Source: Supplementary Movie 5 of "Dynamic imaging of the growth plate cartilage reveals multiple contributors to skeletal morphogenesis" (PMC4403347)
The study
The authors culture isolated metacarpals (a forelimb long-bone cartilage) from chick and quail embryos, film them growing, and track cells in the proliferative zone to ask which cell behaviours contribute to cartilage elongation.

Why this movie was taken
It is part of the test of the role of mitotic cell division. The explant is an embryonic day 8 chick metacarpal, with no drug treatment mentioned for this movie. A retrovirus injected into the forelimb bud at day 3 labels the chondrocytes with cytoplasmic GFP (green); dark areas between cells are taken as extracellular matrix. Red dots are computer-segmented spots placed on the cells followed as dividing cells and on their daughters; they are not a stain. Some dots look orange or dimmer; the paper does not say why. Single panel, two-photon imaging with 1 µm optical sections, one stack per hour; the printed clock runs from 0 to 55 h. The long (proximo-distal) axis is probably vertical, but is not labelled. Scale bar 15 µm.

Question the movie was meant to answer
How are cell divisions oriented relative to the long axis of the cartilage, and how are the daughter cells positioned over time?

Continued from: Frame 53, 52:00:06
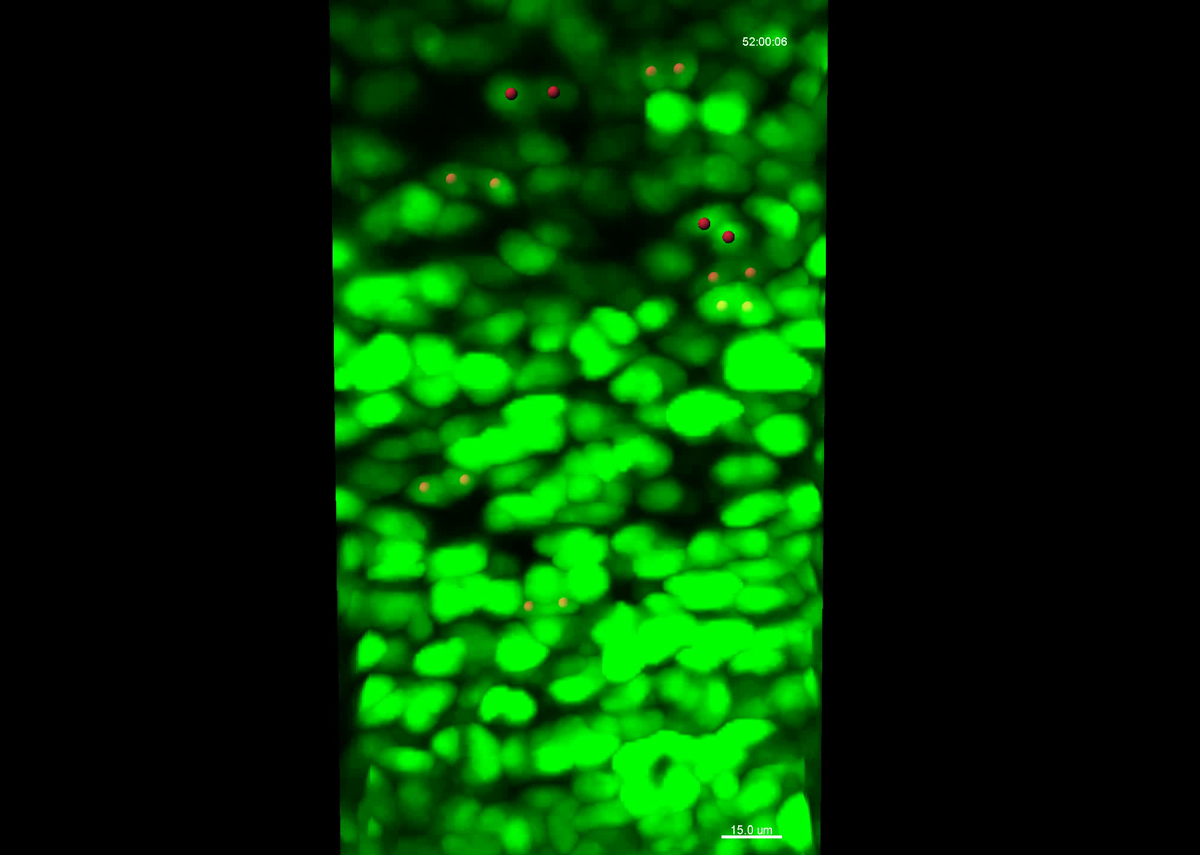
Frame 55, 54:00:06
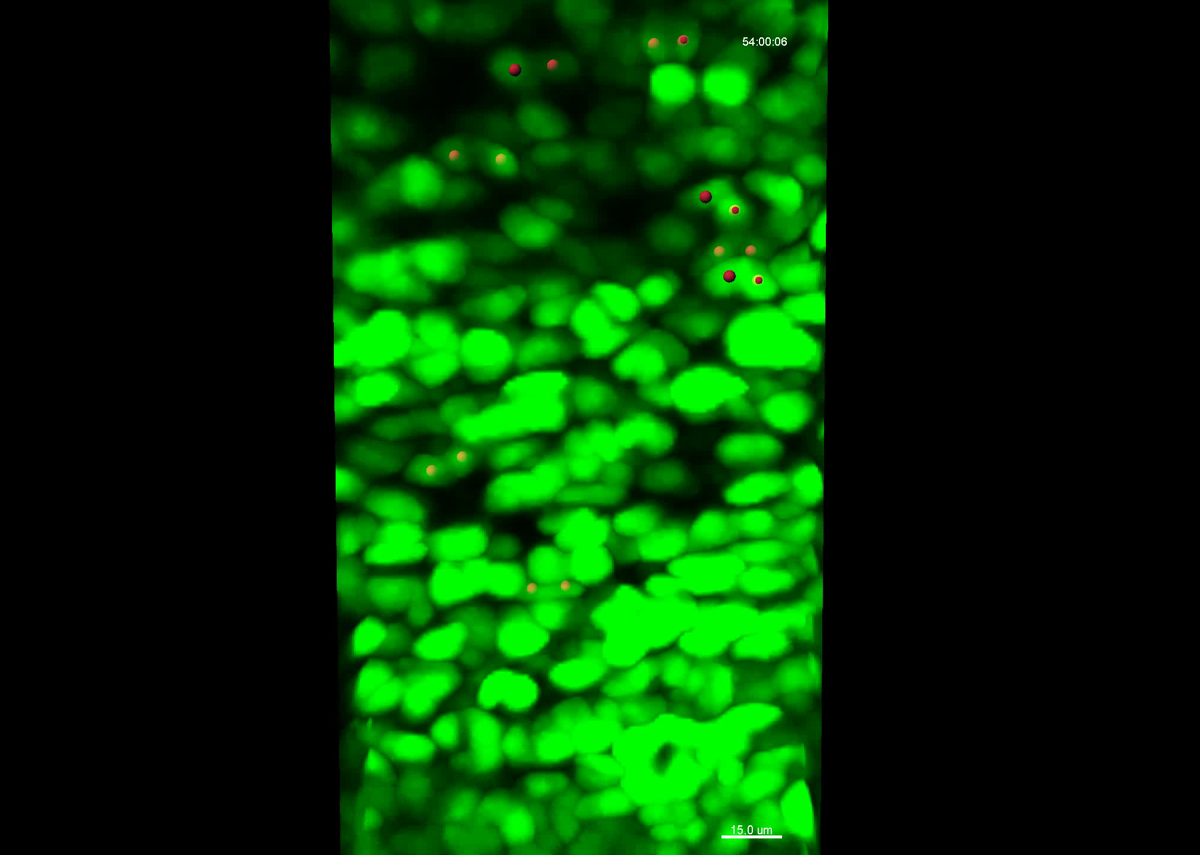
The cartilage keeps lengthening along its probable long axis, by about 2%, at a similar pace in both hours and with no new tracked division. The stretch runs through the whole field: cells at the top shift about 7 µm upward, the column 6–7, the lower pair 5 and the lowest pair 4, with untracked cells beneath it lagging further. The short column stays near 19 µm, its share of the stretch being too small to separate from scatter. The tissue also widens by about 1%, so growth is less purely axial than in the preceding day. Matrix swelling and cell enlargement remain the likeliest causes, though untracked divisions could add to it.

The newest sisters, uppermost in the field, are now recognisable as two GFP bodies side by side with a darker seam between them. This supports the spots directly, and it fits a completed septum.

All sixteen daughters still lie mainly across the axis, the oldest about 39 h after division. The lower pair returns to about 8 µm and 19–24° of tilt, and the pair atop the column eases to about 25°, so both changes at 52:00 were transient. Within this culture, transverse division is not followed by stacking, so these divisions mainly add width.

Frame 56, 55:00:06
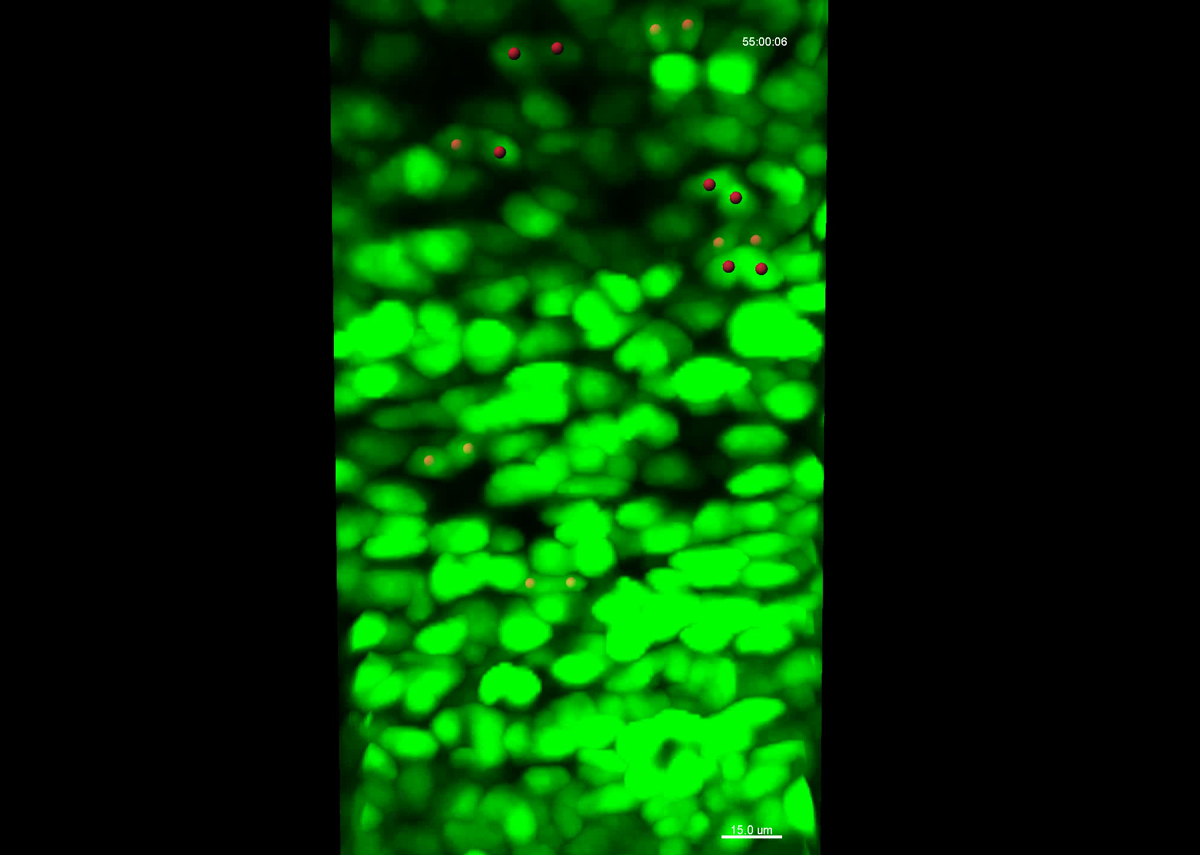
The cartilage is still lengthening along its probable long axis as the record ends, by about 1% in one hour and with no new tracked division. That is close to the pace of the first hours. The upward shift is graded from about 3–4 µm at the uppermost sisters, through 2–3 µm at the column and lower pair, to only about 1 µm at the lowest pair. The tissue also widens by about 0.7%, so this late growth, like the earliest, is partly sideways. The column stays near 19 µm.

Sisters remain side by side, the oldest about 40 h after division. Six of the eight pairs widen by about 1–2 µm and two narrow slightly; one hour cannot separate cell spreading from scatter. The uppermost sisters are divided by a clear dark seam. The lower pair eases to about 17° of tilt.

Across the film, all eight divisions were roughly transverse and none was followed by stacking. Orientation and rearrangement of these daughters thus explain little of the lengthening here, leaving matrix swelling and cell enlargement as its likeliest drivers.

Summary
Chondrocytes build this cartilage by secreting matrix, enlarging and dividing. Over 55 h the tracked span lengthened by about 44% along the probable long axis (roughly 96 to 139 µm); averaged over the field, the tissue lengthened about 36–39% and widened about 13–14%. The pace changed smoothly. It began near 1.2% per hour, with almost equal widening for the first four hours, fell to 0.1–0.3% per hour around 20–37 h, then climbed steadily back to about 1.1% per hour, with some widening again at the end. The fastest early growth came before any cell was marked as divided.

All eight tracked cells divided: three marked by 15–16 h, then one each by about 18, 25, 39, 44 and 50 h. Their daughters appeared side by side and stayed so, the oldest for about 40 h. The short column became three paired rows. It looked static over many intervals, yet lengthened from about 13 to 19 µm, in proportion to the tissue.

The geometry of these divisions therefore explains little of the elongation. Matrix swelling and cell enlargement are its likeliest drivers, though neither was measured, and new cells may still contribute by secreting matrix and growing.

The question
The movie answers this partly: clearly for these eight cells, less so for the tissue. Every division was roughly transverse, seven within about 10° of perpendicular and one tilted 15–20°. The frames at 15:00, 16:00, 18:00, 25:00, 39:00, 44:00 and 50:00 show this. Daughters remained side by side, usually 6–12 µm apart. No pair stacked, as the 22:00, 40:00, 48:00 and 55:00 frames show; the largest lasting tilt was about 25°, in the pair atop the column.

In other chick metacarpal cultures some sisters do pivot toward stacking, and intercalation is reported to need more than 48 h to finish [PMC5634781]. Most pairs of embryonic mouse sister cells do not stack fully either [PMC11509684]. So the absence of stacking here is not proof that it never occurs.

The limits are the small, chosen sample, an unlabelled axis, a flat view that hides depth offsets, and hourly frames without visible spindles. Division times rest on the spots; one middle-region pair may have divided hours earlier, because two GFP bodies flanked its mother's spot from about 7 h. Younger pairs were followed for only 5–16 h, and stacking after 40 h remains possible.

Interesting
First, growth was graded but not confined to a band. Following the GFP pattern, tissue near the uppermost tracked cell lengthened by about 33%, and tissue in the lower half by about 45%. The lower zone may deposit more matrix or enlarge more. I am fairly confident of the gradient, not of its cause. Pulse-labelling new matrix and measuring cell volumes in 3D would test it.

Second, some chondrocytes in the lower zone turned from nearly round into wide discs, mainly after about 34 h, while the tissue around them was stretching along the axis. Passive stretching should make cells longer along the axis, so they may be flattening actively as they mature, or be squeezed by new matrix. Some flat cells also simply entered the field from below as the tissue moved upward. My confidence is moderate, because depth and brightening GFP alter outlines. Membrane-labelled tracking of single cells, with planar polarity perturbed, would help.

Third, the column's three cells divided at about 18, 25 and 39 h, despite sharing a neighbourhood. Cycle timing may be set cell by cell rather than by a local signal. Confidence in the asynchrony is high, but in the explanation low. A FUCCI cell-cycle reporter with altered Ihh or PTHrP signalling could test it.

